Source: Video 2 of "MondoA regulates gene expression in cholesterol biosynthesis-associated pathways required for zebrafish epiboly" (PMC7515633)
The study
The authors ask whether the Mondo pathway, known mainly from adult metabolism, has a role in early development. They lower MondoA with a morpholino (mondoa-mo) and compare with a 5-base mismatch control morpholino (mondoa-mis). Epiboly is the movement in which the blastoderm, a cap of cells on top of the yolk cell, spreads to engulf the yolk.

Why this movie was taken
To follow cell nuclei through the epiboly period so that their numbers and positions can be measured. Both embryos are Tg(h2afva:h2afva-GFP), in which a GFP-tagged histone labels cell nuclei (white). Left: mondoa-mis; right: mondoa-mo. Lateral view, animal pole on top. Digital scanned laser light sheet microscopy at 26 °C. The caption gives 1.0 min between frames. The printed clock runs from 3.96 to 13.31 h at 26 °C; a second label gives hpf (3.30 to 11.09). Scale bar 100 µm.

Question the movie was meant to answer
How do the number, distribution and movement of nuclei over time compare between a control embryo and one with MondoA knocked down?

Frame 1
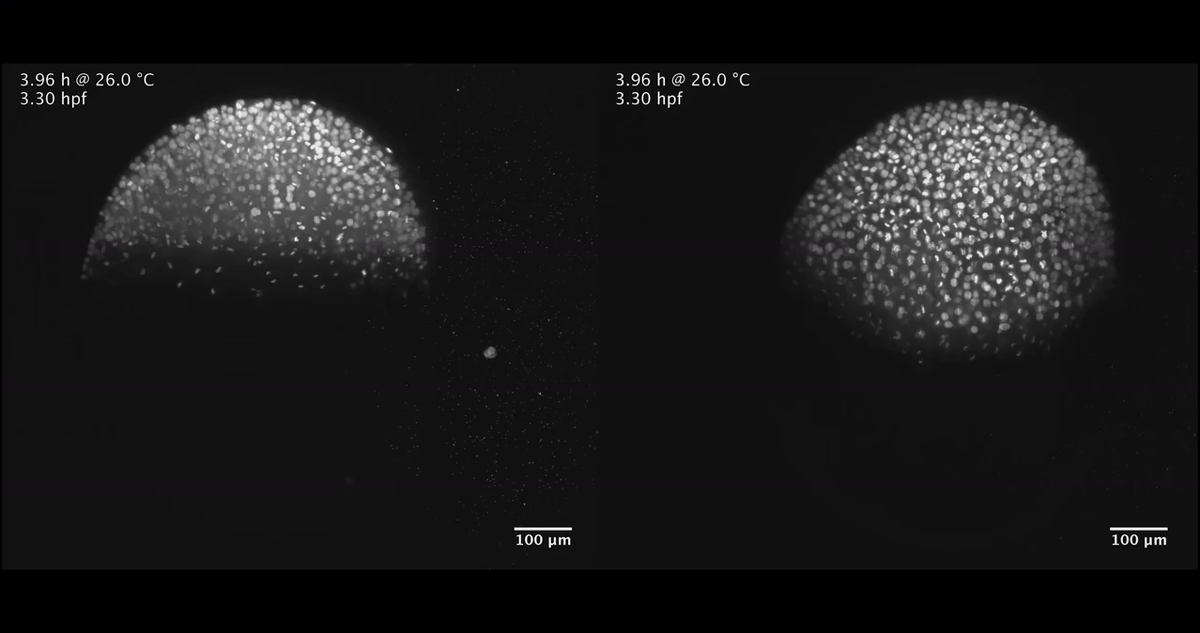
A zebrafish blastula has three main parts: deep cells that will form the embryo, a thin covering epithelium (the enveloping layer), and the yolk cell, whose yolk syncytial layer (YSL) holds nuclei in shared cytoplasm beneath and just beyond the blastoderm margin. In normal epiboly, deep cells intercalate radially and thin the cap, while microtubules and an actomyosin ring in the yolk cell help pull the YSL and the attached enveloping layer toward the vegetal pole. The experiment asks whether this needs MondoA, a glucose-responsive transcription factor that could act through metabolic genes in the embryo or yolk cell.

Both embryos are still blastulae, before epiboly, with histone-GFP nuclei confined to an animal cap and none over the vegetal yolk. Many nuclei are compact bright bars among rounder interphase ones, so cells are probably still dividing in the rapid, partly synchronous cycles typical around the midblastula transition. In the control, a sparse belt of small, rod-like nuclei lies below the crowded cap; these are probably YSL nuclei, several apparently condensed for mitosis. The knockdown cap also carries abundant nuclei, so no early loss of cells is evident. Its margin looks lower and curved, probably because the embryo is tilted, so this is not evidence of faster spreading.

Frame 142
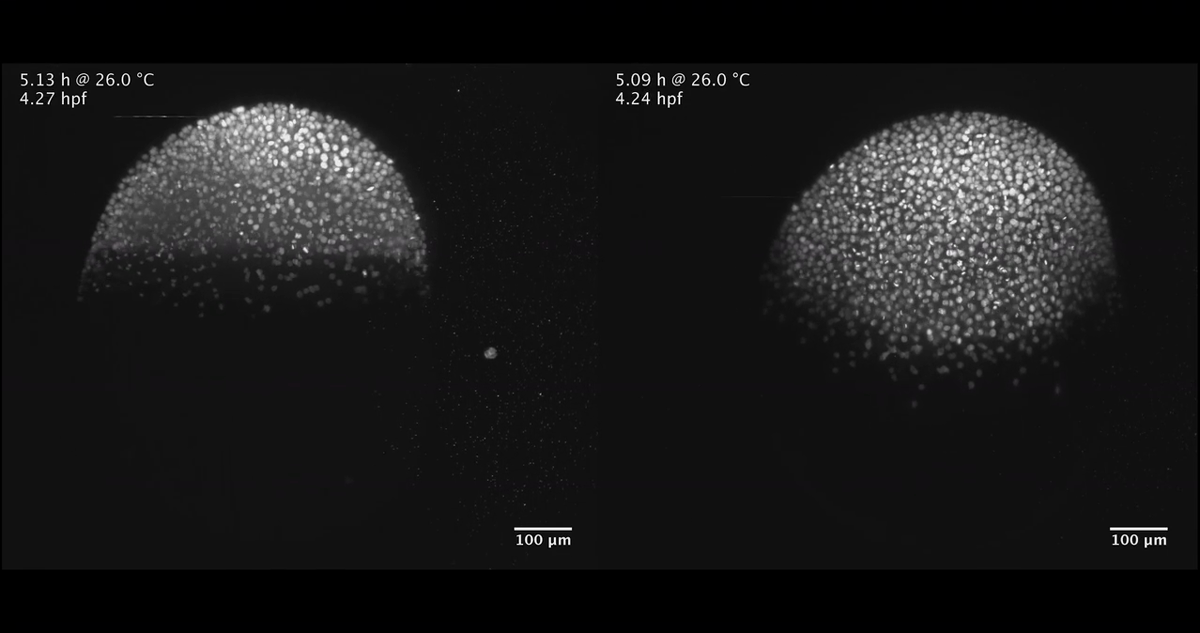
The blastulae are building cell number before spreading much: nuclei become smaller and more closely packed, as expected when blastomeres divide without growing. Mitoses are plentiful at first, sparse around 4.6 to 4.7 h, then return. In the knockdown, condensed nuclei appear mainly in lower and lateral regions and later more broadly across the cap, with a peak near 5.1 h. This patchy wave with a long interphase fits cycles that slow and lose synchrony after the midblastula transition.

The probable YSL nuclei finish the mitosis seen at the start, round up, then divide once more and nearly double in the belt, supporting the earlier reading of the rods as mitotic. Condensation begins near 4.7 h in both embryos. In the control it sweeps along the belt as a wave, from one flank at about 4.73 h to the other at about 5.0 h, while the knockdown's visible belt condenses within a few minutes. With shared cytoplasm, cell-cycle regulators probably pass from nucleus to nucleus. Some knockdown daughters stay joined in irregular chains, and a few control daughters also touch.

The margins move only slightly vegetally in both embryos. MondoA knockdown has therefore not visibly blocked proliferation or YSL formation; residual maternal MondoA protein could mask an early role.

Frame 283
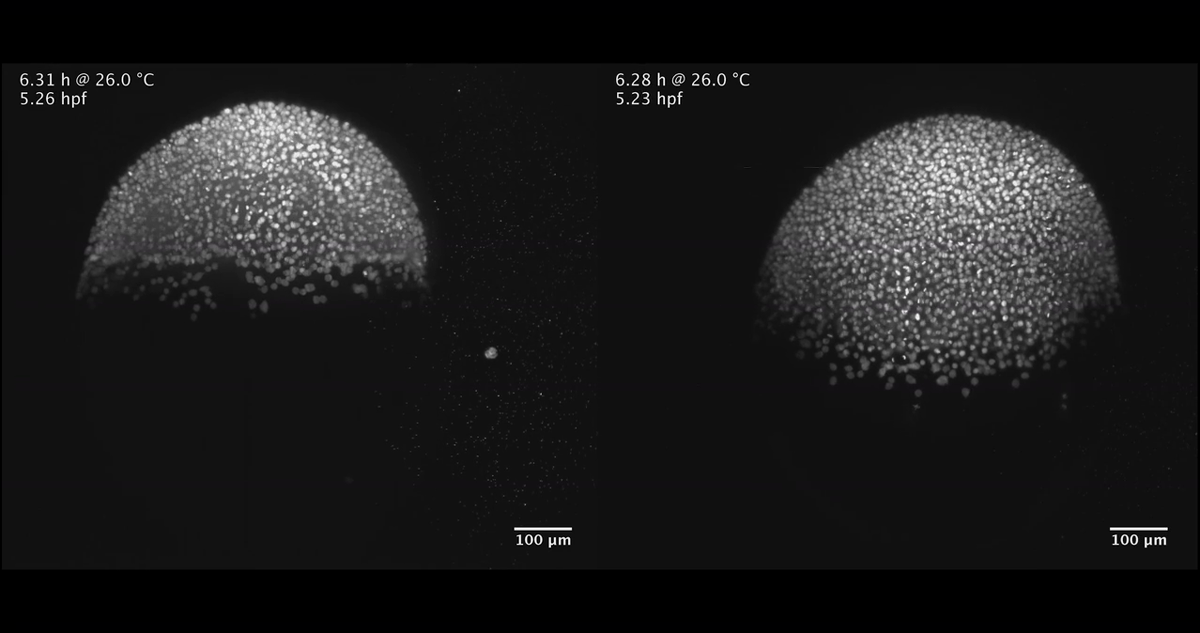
The yolk syncytial nuclei appear to be leaving the cell cycle while the blastoderm closes in on them. In both embryos the belt nuclei swell into larger, dimmer ovals, without another collective condensation or doubling in number. In zebrafish generally, these nuclei stop dividing and enlarge before epiboly, when the YSL turns to transcription and to pulling on the blastoderm. Two knockdown nuclei lying far out on the yolk are exceptions: one condenses and splits into a pair near 6.05 h, and another collapses into a compact star near 6.2 h without separating. Exit from the cycle is therefore not complete, and at least one late division may be failing; two nuclei cannot tie this to MondoA.

The crowded blastoderm edge advances only tens of micrometres, while the outermost yolk nuclei barely move vegetally, so the gap between them narrows. This could reflect early spreading of the blastoderm over the YSL, perhaps with some crowding of yolk nuclei toward it.

Blastoderm cells keep dividing, with nuclei becoming smaller and denser. In the knockdown, mitoses shift from the middle and upper cap to sparser patches nearer the margin, so synchrony is fading. MondoA loss still shows no clear effect on nuclear supply, which reaches about the same packing in both caps.

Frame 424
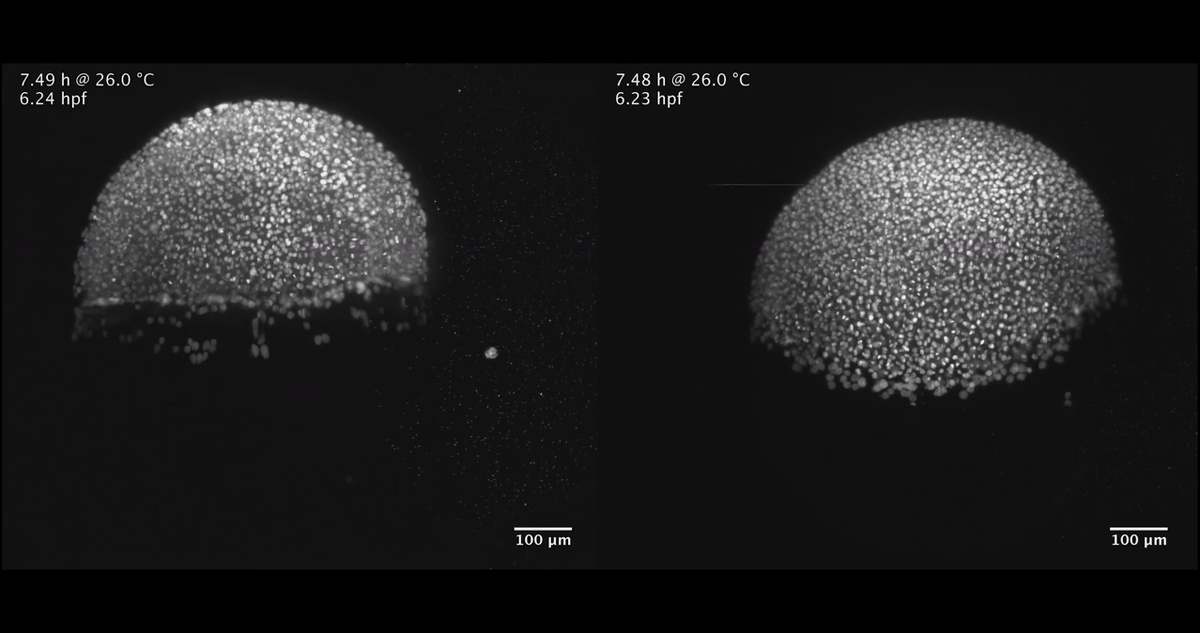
Epiboly now separates the two embryos: in the control the yolk syncytial layer sets off vegetally, while in the knockdown it nearly stays put. Control yolk nuclei creep at first, then accelerate after about 7.1 h, their outermost members gaining roughly 80 µm over the interval. Some stretch along the animal-vegetal axis, as expected if yolk-cell microtubules and motors, or cortical flow, tow them. The blastoderm covers some of these nuclei while others pull ahead, reopening the gap that had narrowed. The control margin also advances about 30 to 70 µm and sharpens into a dense line of nuclei, perhaps the beginning germ ring.

In the knockdown, the central leading nuclei gain only about 10 µm, yet the deep-cell edge advances some 30 to 60 µm, much like the control's, and crowds down over the yolk nuclei. Nuclei in the cap are as densely packed as in the control. Deep cells can therefore still spread at this stage, and the first difference lies in the yolk cell, probably in its traction. MondoA may support the yolk machinery or its supplies, but the nuclei alone cannot show which, and delay rather than arrest remains possible.

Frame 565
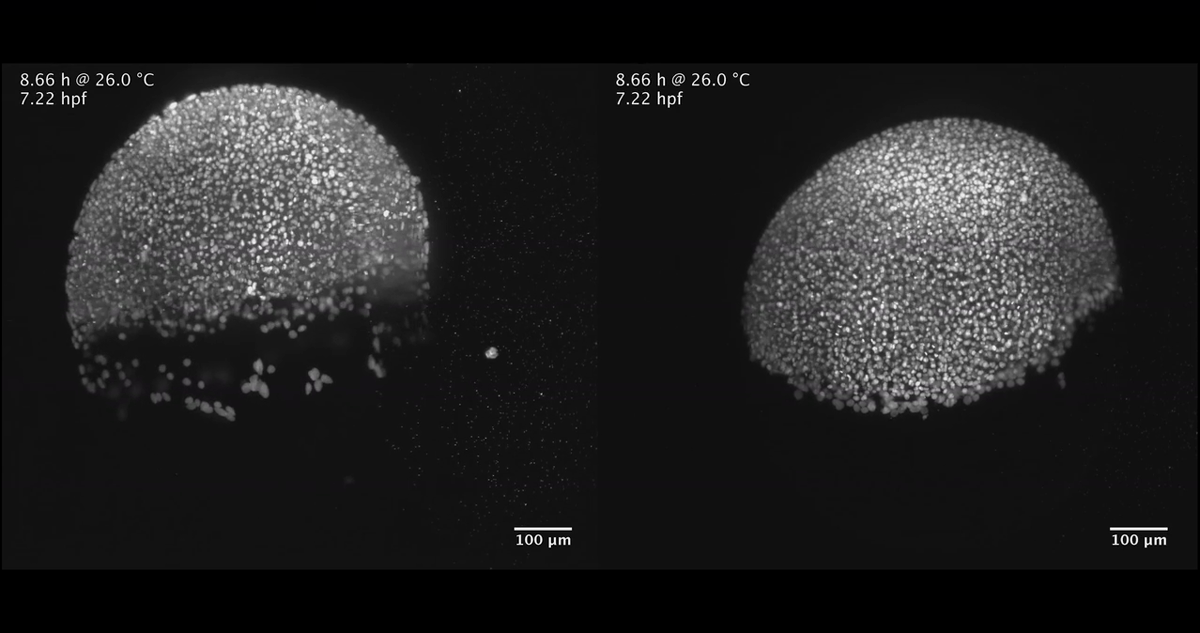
The control yolk syncytial layer keeps towing its nuclei vegetally and outpaces the deep cells, so epiboly proceeds from the yolk cell outward. Its leading nuclei advance about 100 µm at a fairly steady pace and stay in small clusters, as nuclei carried together in shared cytoplasm would. The dense deep-cell edge follows more slowly, widening the gap. The sharp nuclear line at the margin gives way to scattered larger, dimmer nuclei just ahead of it, probably trailing yolk or enveloping-layer nuclei. Deep cells may meanwhile be turning inward to form the germ ring; in a close-up of a control embryo from the same study, a tracked marginal cell does so at these clock times. Their slow edge could then partly reflect cells leaving the surface. The animal pole also rises roughly 30 µm, through embryo lengthening or drift.

In the knockdown, the central vegetal front creeps only 20 to 30 µm, while small, crowded blastoderm nuclei cover most of the remaining yolk nuclei. An outlying yolk nuclear pair on one flank draws back about 20 µm toward the blastoderm while the opposite flank's front advances about 40 µm, so rotation of the embryo probably contributes. Cells remain abundant, which fits weak yolk-cell traction, perhaps from defective microtubules or their supply. Slow progress still leaves delay possible.

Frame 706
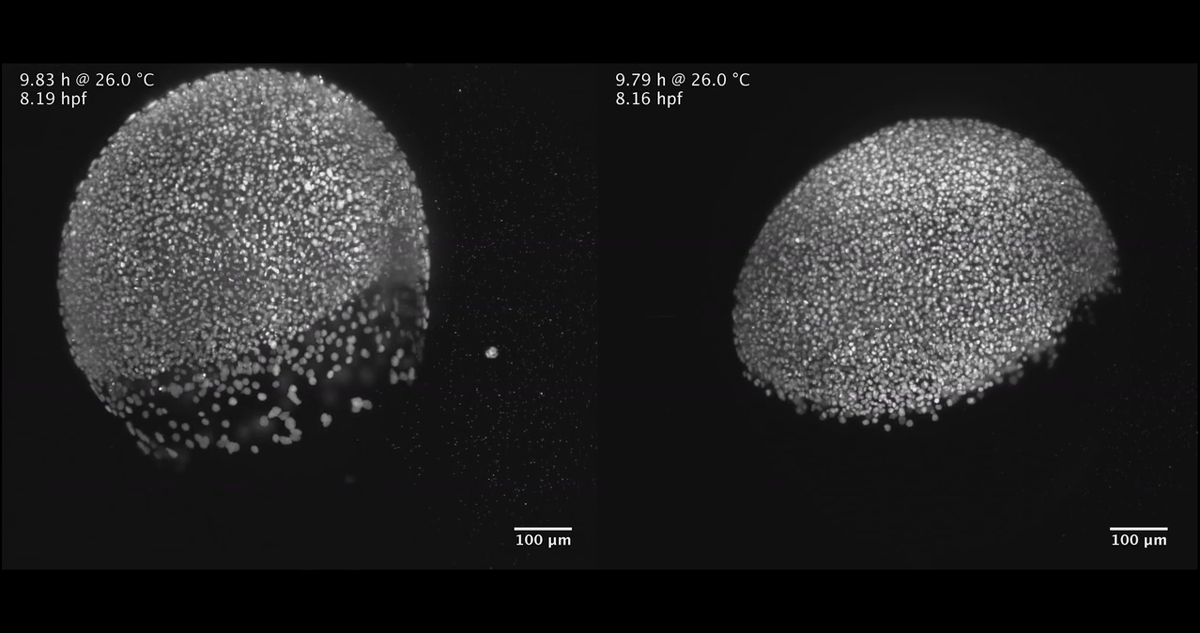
The control yolk cell keeps carrying its syncytial nuclei vegetally, and the leading ones gain about 70 µm. The deep-cell edge turns oblique: it advances about 120 to 160 µm on one flank and nearly closes on the yolk nuclei there, but stalls on the other. The yolk-nuclear front tilts the same way, so rotation probably contributes, although dorsoventral differences in cell convergence could too. Many large, evenly spaced nuclei now occupy the gap. Without a wave of condensation, these are more likely uncovered and spreading yolk or enveloping-layer nuclei than new divisions. Deep-cell nuclei stay small and dense, with scattered bright, elongated profiles suggesting asynchronous mitoses.

The knockdown's central front gains only about 20 µm, with its animal pole fixed. The outlying yolk nuclear pair is drawn back a further 45 µm or so and reaches the blastoderm margin by about 9.9 h, although the deep-cell edge beside it hardly moves. Some yolk nuclei thus travel the wrong way, through pulling within the syncytium, cortical flow or rotation. Blastoderm nuclei crowd to the very edge, leaving few yolk nuclei exposed. A mere delay becomes less likely, since the embryo falls further behind without the acceleration the control showed near 7.1 h.

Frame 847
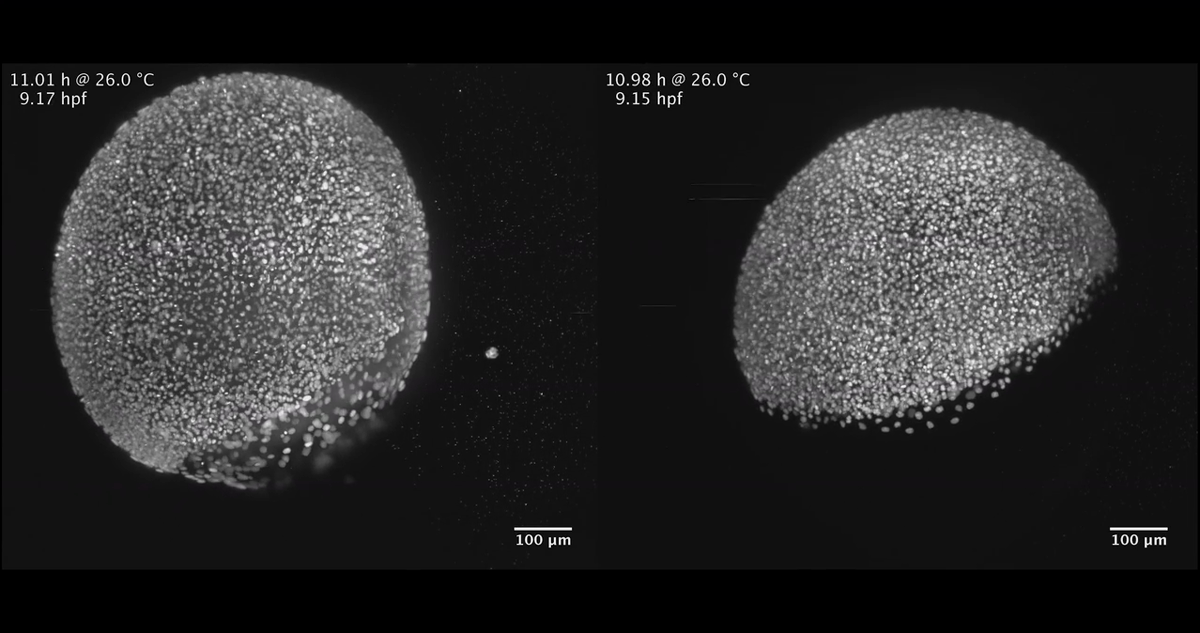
The control's deep cells are now catching up as the yolk cell's front rounds toward the vegetal pole. Their edge advances by roughly 100 µm or more, including on the flank that had stalled, and the belt of exposed larger nuclei narrows steadily. The leading nuclei gain only about 50 µm in projection, but the curve hides part of their path. They also crowd together, as expected where the circumference shrinks; in late epiboly generally, an actomyosin ring constricts here. Deep-cell nuclei stay dense at the margin and along one flank but thin out between, consistent with radial spreading plus convergence, though rotation could alter the view.

In the knockdown, the front gains only about 10 µm and the animal pole rises about 20 µm. A loose row of single, evenly spaced nuclei emerges ahead of the dense deep-cell edge, which barely moves or slightly recedes. These are probably enveloping-layer nuclei; in another knockdown embryo of the same study, nuclei identified as enveloping layer occupy the zone ahead of stalled deep cells, together with yolk nuclei. The covering epithelium thus begins to outrun the deep cells here. Marginal deep cells may still be internalising, since a tracked cell at the margin of a knockdown embryo turns inward and climbs toward the animal pole at these clock times. Deep cells remain abundant, so severe slowing of their spread fits better than cell shortage.

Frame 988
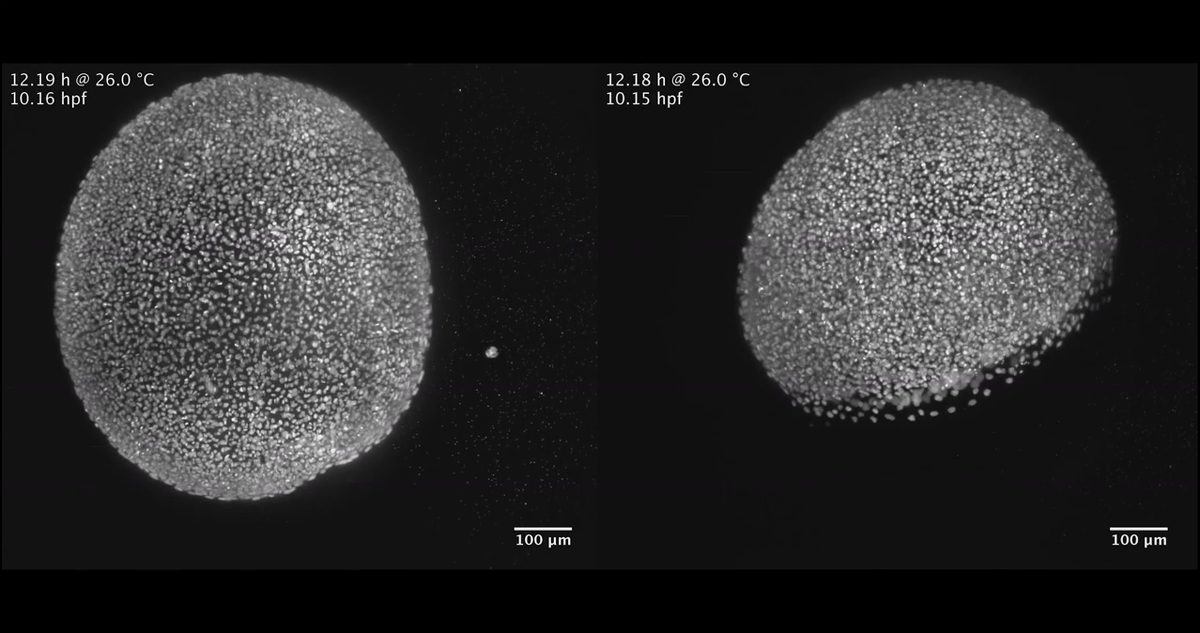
The control is completing epiboly: its deep cells overrun the last visible exposed nuclei, and the gap over the yolk shrinks to a flat oblique rim by about 11.6 h, then to a small notch. That notch is probably the closing blastopore, turned partly out of view, which would also hide any remaining yolk plug. Fast at first, the change slows after 11.8 h as little yolk remains to cover. Deep-cell nuclei thin out on the facing side, as expected from spreading plus convergence.

In the knockdown, deep cells begin to draw away from the layers beneath and ahead of them. From about 11.3 h, large, merged nuclei show through at the margin and become plainer. They are probably yolk syncytial nuclei bunched in shared cytoplasm, lying behind a fringe of single, evenly spaced, probably enveloping-layer nuclei. The deep-cell edge recedes by up to 30 µm behind that fringe. The fringe itself gains about 20 µm on one flank and is lost or drawn in by some 75 µm at the opposite corner, where the cap narrows. The animal pole rises about 50 µm, making the cap taller and rounder. In a bright-field recording of another knockdown embryo, the margin also narrows as the yolk bulges up into a rising cap, so marginal constriction and late doming are likely here, though drift could add. MondoA loss thus seems to uncouple vegetal progress from cell supply and some shape change.

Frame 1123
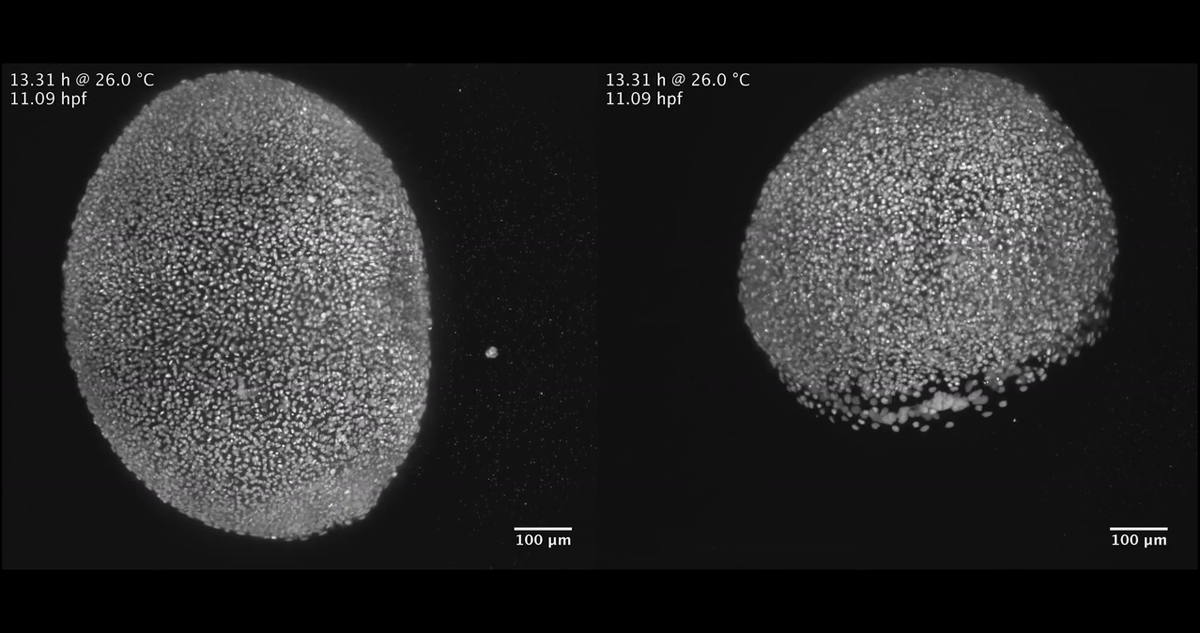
The control has nearly finished epiboly and is lengthening its body. Nuclei cover almost the whole visible surface, but the notch over the probable blastopore persists, is deepest near 13.0 h, and is only shallow by the last frame. A nuclear map from the same study still shows a tiny nucleus-free spot at this time, so final closure is probably not complete. The embryo extends vegetally by roughly 70 µm while narrowing by about 15 to 20 µm. Convergence and extension probably drive this, perhaps with a tailbud forming at the crowded vegetal end. Nuclei also fill the sparser facing side, through cell movement, division or slight rotation.

In the knockdown, the outermost nuclei advance only about 10 to 20 µm centrally, while the deep-cell edge stalls or retracts slightly. The animal pole rises a further 20 µm. From about 12.6 h bare yolk opens between the deep cells and the clump of probable yolk nuclei, leaving the clump stranded behind the single row of probable enveloping-layer nuclei. Deep-cell spreading is therefore impaired in its own right, or deep cells have lost their hold on the layers that would carry them. Nuclei remain abundant to the end, at about the same packing in the upper cap as in the control, so the clearest defect is their movement and distribution. Counts through the whole depth are needed to exclude modest loss.

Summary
In epiboly, dividing cells supply the blastoderm while the yolk cell helps draw its margin vegetally. Both embryos first multiplied nuclei over 3.96–6.3 h: divisions lost synchrony, blastoderm nuclei became smaller and denser, and probable yolk syncytial nuclei condensed from about 4.7 h, as a travelling wave lasting to about 5.1 h in the control. They then enlarged without another collective division, apart from two outlying knockdown nuclei that condensed late.

The embryos parted after about 7.1 h. In the control, yolk nuclei accelerated vegetally ahead of the deep cells, leaving a wide gap at 8.66 h. Deep cells narrowed it by 11.01 h and had nearly closed over the yolk by the end, with a small notch still visible; the embryo meanwhile lengthened, probably by convergence and extension.

In the knockdown, deep cells at first advanced about as far as the control's and covered most yolk nuclei by 8.66 h, but the yolk-nuclear front never accelerated. From about 10 h a row of probable enveloping-layer nuclei moved ahead of the stalled deep cells. The cap grew taller and rounder after 11 h, merged yolk nuclei showed at the margin from about 11.3 h, and bare yolk opened behind them from about 12.6 h. Weak yolk-cell traction is a likely early cause, but deep-cell spreading also failed.

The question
The movie answers movement and distribution clearly for this pair of embryos, but number only partly. Before epiboly (3.96–6.31 h), nuclei multiply in both. From 6.31 to 13.31 h, the control's leading edge of nuclei descends roughly 400 µm in projection, the knockdown's roughly 60 to 80 µm at mid-margin, with the flanks differing through tilt or rotation; the 8.66, 11.01 and 13.31 h frames show the divergence. Control nuclei finally cover almost the whole visible surface, whereas knockdown nuclei stay packed in an animal cap. The control ends with more nuclei on its visible face (very roughly 2,400 against 1,700) mainly because that face is larger: packing in the upper cap is about the same, near 60 per 10,000 µm². A gross shortage is not apparent, but this view hides deep nuclei and modest loss needs counts. One embryo each, tilted differently, cannot establish penetrance, and MondoA specificity needs rescue or mutant data.

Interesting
1. Knockdown yolk nuclei probably form a clump at the margin, showing from about 11.3 h, while control nuclei cluster during transport at 8.66 h. Some knockdown yolk nuclei were already joined in chains after the division near 4.8 h, and an outlier stayed condensed and star-shaped after 6.2 h. Faulty spindles or damaged yolk microtubules could leave nuclei joined or let them collapse together. Confidence: moderate for yolk identity, low for cause. Test: image spindles and yolk microtubules with a YSL-specific nuclear label, then try microtubule stabilisation.

2. Deep cells separate from the layers ahead of them in both embryos, but differently: the control's gap opens as yolk nuclei advance and later closes, the knockdown's late gap as deep cells stall or retract behind probable enveloping-layer and yolk nuclei. In cofilin 1 knockdown, deep cells lag while the enveloping layer advances, because adhesion between the layers is lost (PMC3008747), and in aplnra knockdown yolk nuclei run ahead of the blastoderm margin (PMC2783034). Deep-cell adhesion or motility may similarly need MondoA. Confidence: moderate. Test: mark the enveloping layer separately, and compare YSL-only knockdown with chimeras carrying knockdown deep cells in normal hosts.

3. The knockdown cap rounds and rises after 11 h with little vegetal progress. Other knockdown recordings from the study show the yolk bulging up into a rising cap and a marginal cell internalising, so contraction, late doming and internalisation may persist while epiboly stalls. Confidence: moderate that shape change continues, low for its force, because drift or tilt could contribute. Test: track cells in three dimensions, image actomyosin, and cut the marginal ring by laser to measure tension.

